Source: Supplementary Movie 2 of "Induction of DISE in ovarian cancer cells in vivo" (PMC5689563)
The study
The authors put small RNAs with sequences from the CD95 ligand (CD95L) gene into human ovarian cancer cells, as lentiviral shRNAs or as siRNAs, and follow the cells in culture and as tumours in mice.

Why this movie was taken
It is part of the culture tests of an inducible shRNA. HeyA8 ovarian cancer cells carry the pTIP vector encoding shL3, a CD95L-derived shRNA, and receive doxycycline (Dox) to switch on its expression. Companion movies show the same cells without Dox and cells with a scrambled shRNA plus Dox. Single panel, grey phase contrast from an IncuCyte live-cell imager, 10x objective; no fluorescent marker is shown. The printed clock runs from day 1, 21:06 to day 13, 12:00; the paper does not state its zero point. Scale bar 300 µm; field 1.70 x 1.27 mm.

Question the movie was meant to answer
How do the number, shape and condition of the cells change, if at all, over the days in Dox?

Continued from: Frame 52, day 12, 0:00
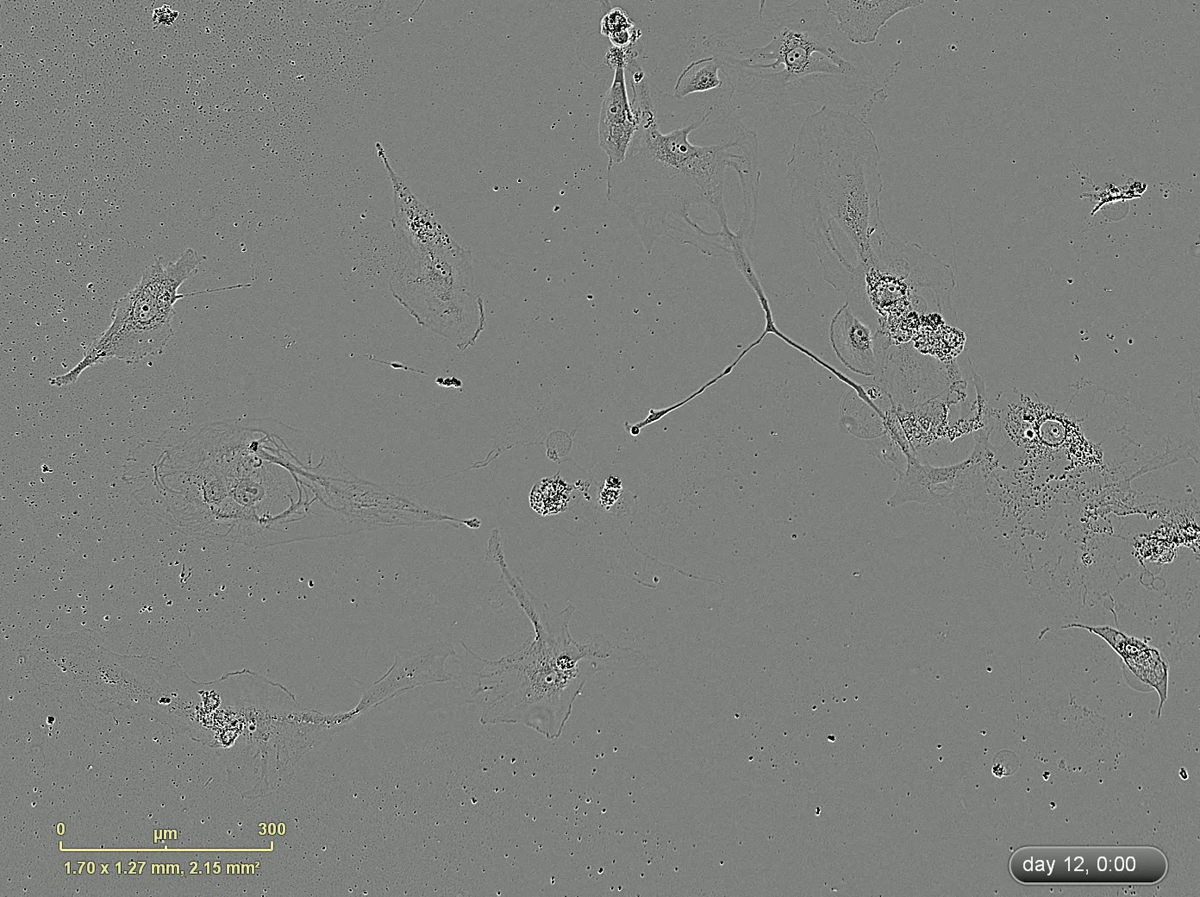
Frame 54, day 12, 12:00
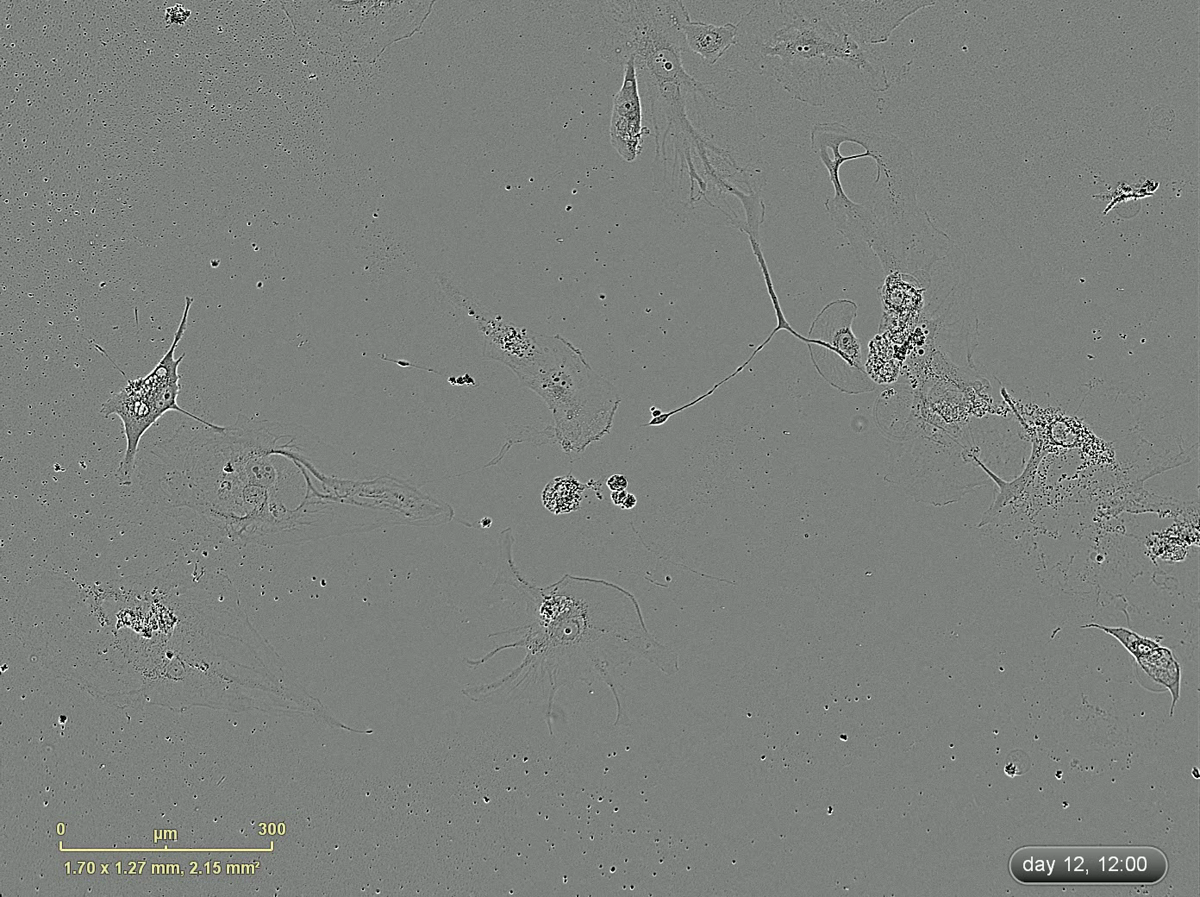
The HeyA8 survivors keep crawling and remodelling, still without a convincing division. The branched cell's nucleus moves about 120 µm up as its sheet fans out over the plastic. At 6:00 its lower-right arm still reaches, as one cable, to a thin lamella against the giant cell's left margin. By noon the cable has parted beyond the fan-shaped cell, and that far lamella remains as a dense, armed body beside the giant cell. It is probably a severed, nucleus-free piece that still adheres and contracts. The giant cell's own nucleus has not moved, so contraction of the giant cell is unlikely.

The upper-left spindle turns ragged and packs clear vacuoles around its nucleus, so its recurring compartment stress has returned. Its neighbour crawls roughly 200 µm and shortens its tail. The lower-left cell respreads from its stretched form. In the long cell between them, several round, nucleus-like outlines support multinucleation, hence failed cytokinesis; its tail has lost its tip.

Above the central-right granular masses, cables now frame windows in a thin sheet, probably where contraction opened it. The granular sphere above the branched cell disappears from the field.

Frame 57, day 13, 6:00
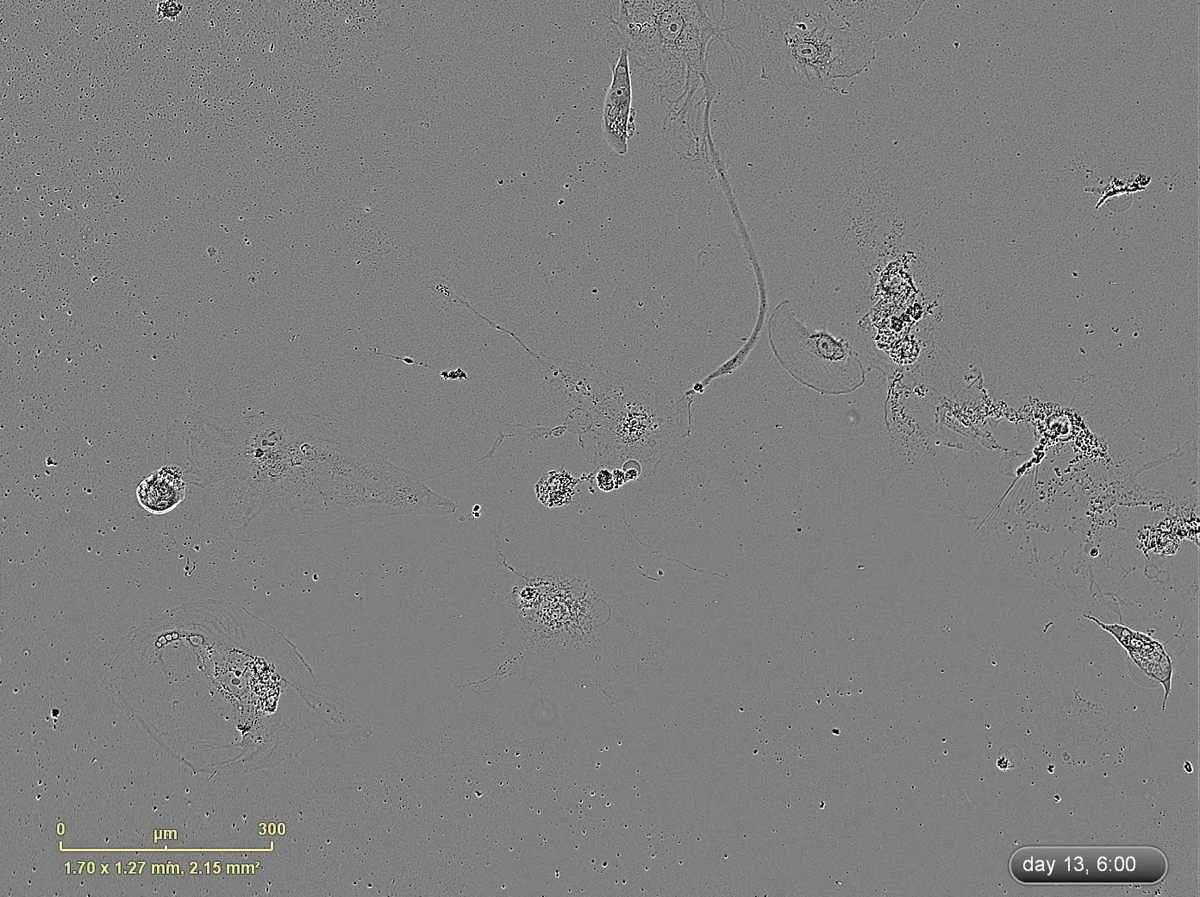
The HeyA8 culture is now visibly running down, with about ten convincingly live cells in view and no clear division. By 18:00 the long-armed cell at lower centre has lost its arms and collapsed into a granular heap whose nucleus is no longer distinct; the crawling cell above it follows, leaving a beaded tail. Both then stay put and fade, which suits lost membrane integrity, though death type is unreadable.

The vacuolated upper-left spindle first stretches a long tail, then withdraws it and becomes a bright, vacuole-packed sphere. Its slow contraction suggests dying more than mitosis, but rounding has reversed before.

The windowed sheet at central right disintegrates, so the thin cell carrying the granular masses has probably died too. The severed piece of the branched cell draws into a strand by 18:00, then shrivels into beads over the giant cell, as expected of a fragment without a nucleus. The giant's nucleus stays fixed, supporting its death.

Some cells still work: the branched cell releases its lower-right arm by midnight, straightening its fork into one cable; the fan-shaped cell turns its lamella; and the lower-left cell shifts its granular centre about 160 µm rightward.

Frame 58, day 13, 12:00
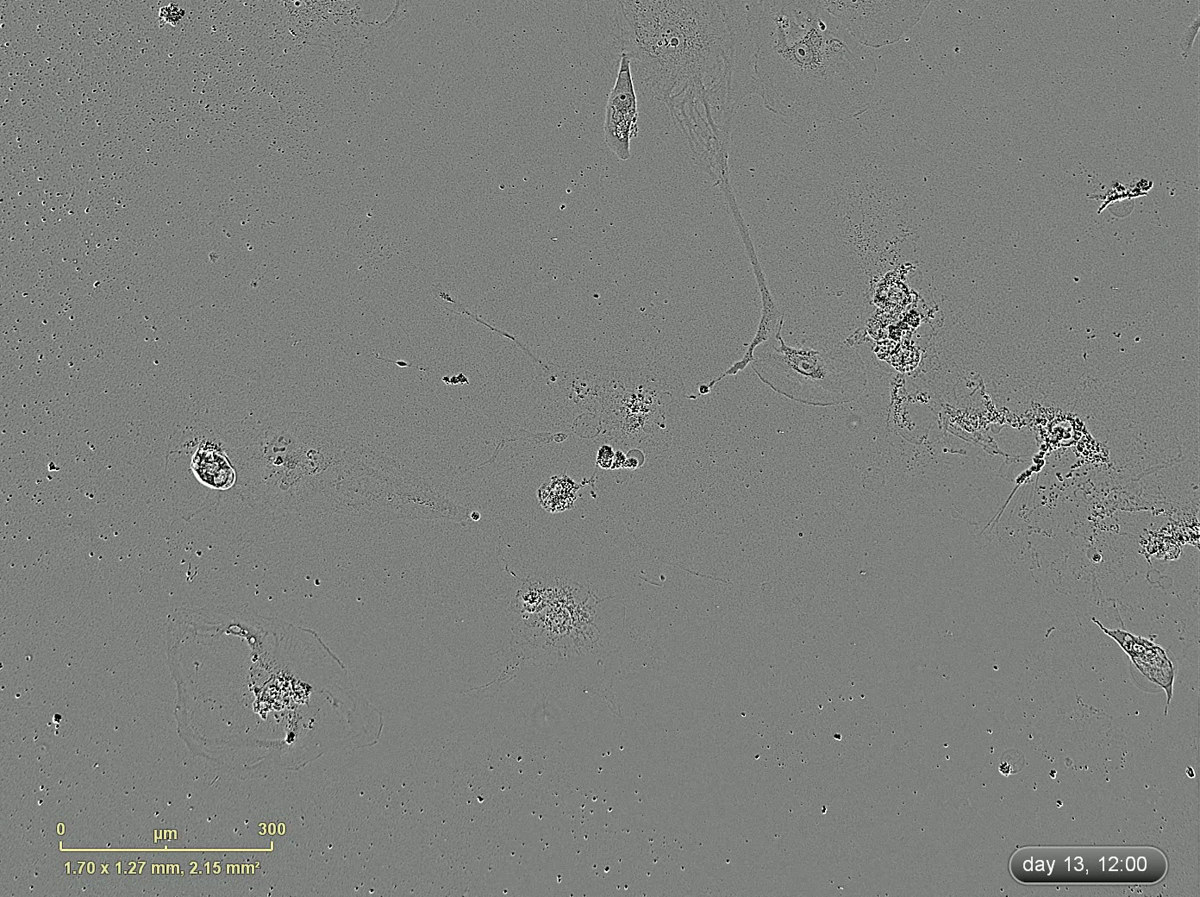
The HeyA8 culture ends with nine or ten live-looking cells, about half its day 1 number and under a third of its day 3-4 peak, and no convincing division, but the survivors still move. I read the vacuole-packed sphere's contraction as suggesting dying; that now looks doubtful, because it has moved about 80 µm toward its long neighbour, turned oval and apparently regained a faint margin, though drifting over that neighbour is possible. The multinucleate neighbour fades at its edges, so it may be thinning or failing.

The lower-left cell pulls in its left side by about 90 µm and carries its vacuoles rightward, so its contractile machinery still works. The fan-shaped cell shifts left and meets the branched cell's cable with a short arm. A cell enters at the upper right edge, an arrival rather than a birth. The collapsed heaps, giant cell and blistered spindle at lower right never recover, supporting their death.

Arrest with enlargement, some multinucleation and slow, unsynchronised death fit shL3 silencing genes needed for division and survival. The same cells without Dox, and scrambled-hairpin cells in Dox, filled their fields about a week earlier, so neither Dox nor the vector explains it; the silenced genes remain unseen.

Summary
HeyA8 cells normally couple growth to division, rounding up for mitosis and respreading as daughters. Here doxycycline should induce shL3, which the RNA-induced silencing complex uses to repress matching mRNAs; neither is visible. The cells divided at first: about seven attached at clock zero, twenty on day 1 and some 30-35 by days 3-4. Then net proliferation stopped, although cells kept growing, to 150-200 µm across by day 6, when 25-30 remained. From day 8, loss clearly outpaced replacement: about 20 cells by day 8, 12:00, and nine or ten live-looking ones by day 13.

Survivors kept crawling, reversing polarity and respreading through day 13. Protrusion often outran rear release, leaving long tails, strands and even a severed lamella. Vacuoles swelled and disappeared repeatedly, notably on days 10-11. One giant cell moved until day 10, then stopped for good. Other cells collapsed one by one from day 7 to day 13.

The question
The movie answers the descriptive question clearly. Cell number rises for three to four days, levels off, then falls to about half the day 1 count, although migration across the field edges blurs the counts. Enlargement and flattening develop from about day 4; days 8-13 show vacuolation, contraction, branching and asynchronous death. No convincing completed division was seen after day 6, but brief divisions could fall between six-hourly frames. The companion movies narrow the cause: the same cells without Dox nearly cover the field by day 6-7, and scrambled-hairpin cells in Dox, seeded more densely, do so by about day 6. The effect therefore needs shL3 and Dox together. In other work shL3 from this vector also killed HeyA8 cells, and toxic CD95L-derived RNAs acted by silencing survival genes through their 3'UTRs (PMC5655136). The silenced genes and the death pathway still need markers here.

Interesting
1. One cell rounded into a pair around day 7, 0:00, respread as a single cell and carried two nuclei for days; others have very large nuclei or several nucleus-like outlines (giant cell, day 8; long left-hand cell, day 12). I am fairly confident of one failed cytokinesis, and only moderately of re-replication or mitotic slippage in the giant cell. Track H2B and FUCCI reporters at minute intervals, and measure DNA content.

2. Vacuole clusters appear, merge into one and reappear within about six hours while the cell stays spread (upper-left cell, days 10-11). This suggests reversible endolysosomal or macropinocytic stress. I am confident of the fluctuation, but not of the compartment's identity. Test with dextran uptake, LAMP1 and Rab markers, and PIKfyve or macropinocytosis inhibitors.

3. Rounded cells can respread: the small oval on day 11, and a small cell that broke into knobs on day 7, stayed a bright sphere from day 8, 18:00 to day 11, 6:00, then spread into a crawling fan. Conversely, a smooth, spread-looking spindle at lower right kept its place from day 9 to the end with a blister on its side, and is probably dead. Shape alone therefore predicts death poorly. Swings in cortical tension or adhesion could explain the recoveries; I am fairly confident of them, but not of the mechanism. Combine caspase and membrane-integrity reporters with myosin imaging, and test ROCK inhibition.

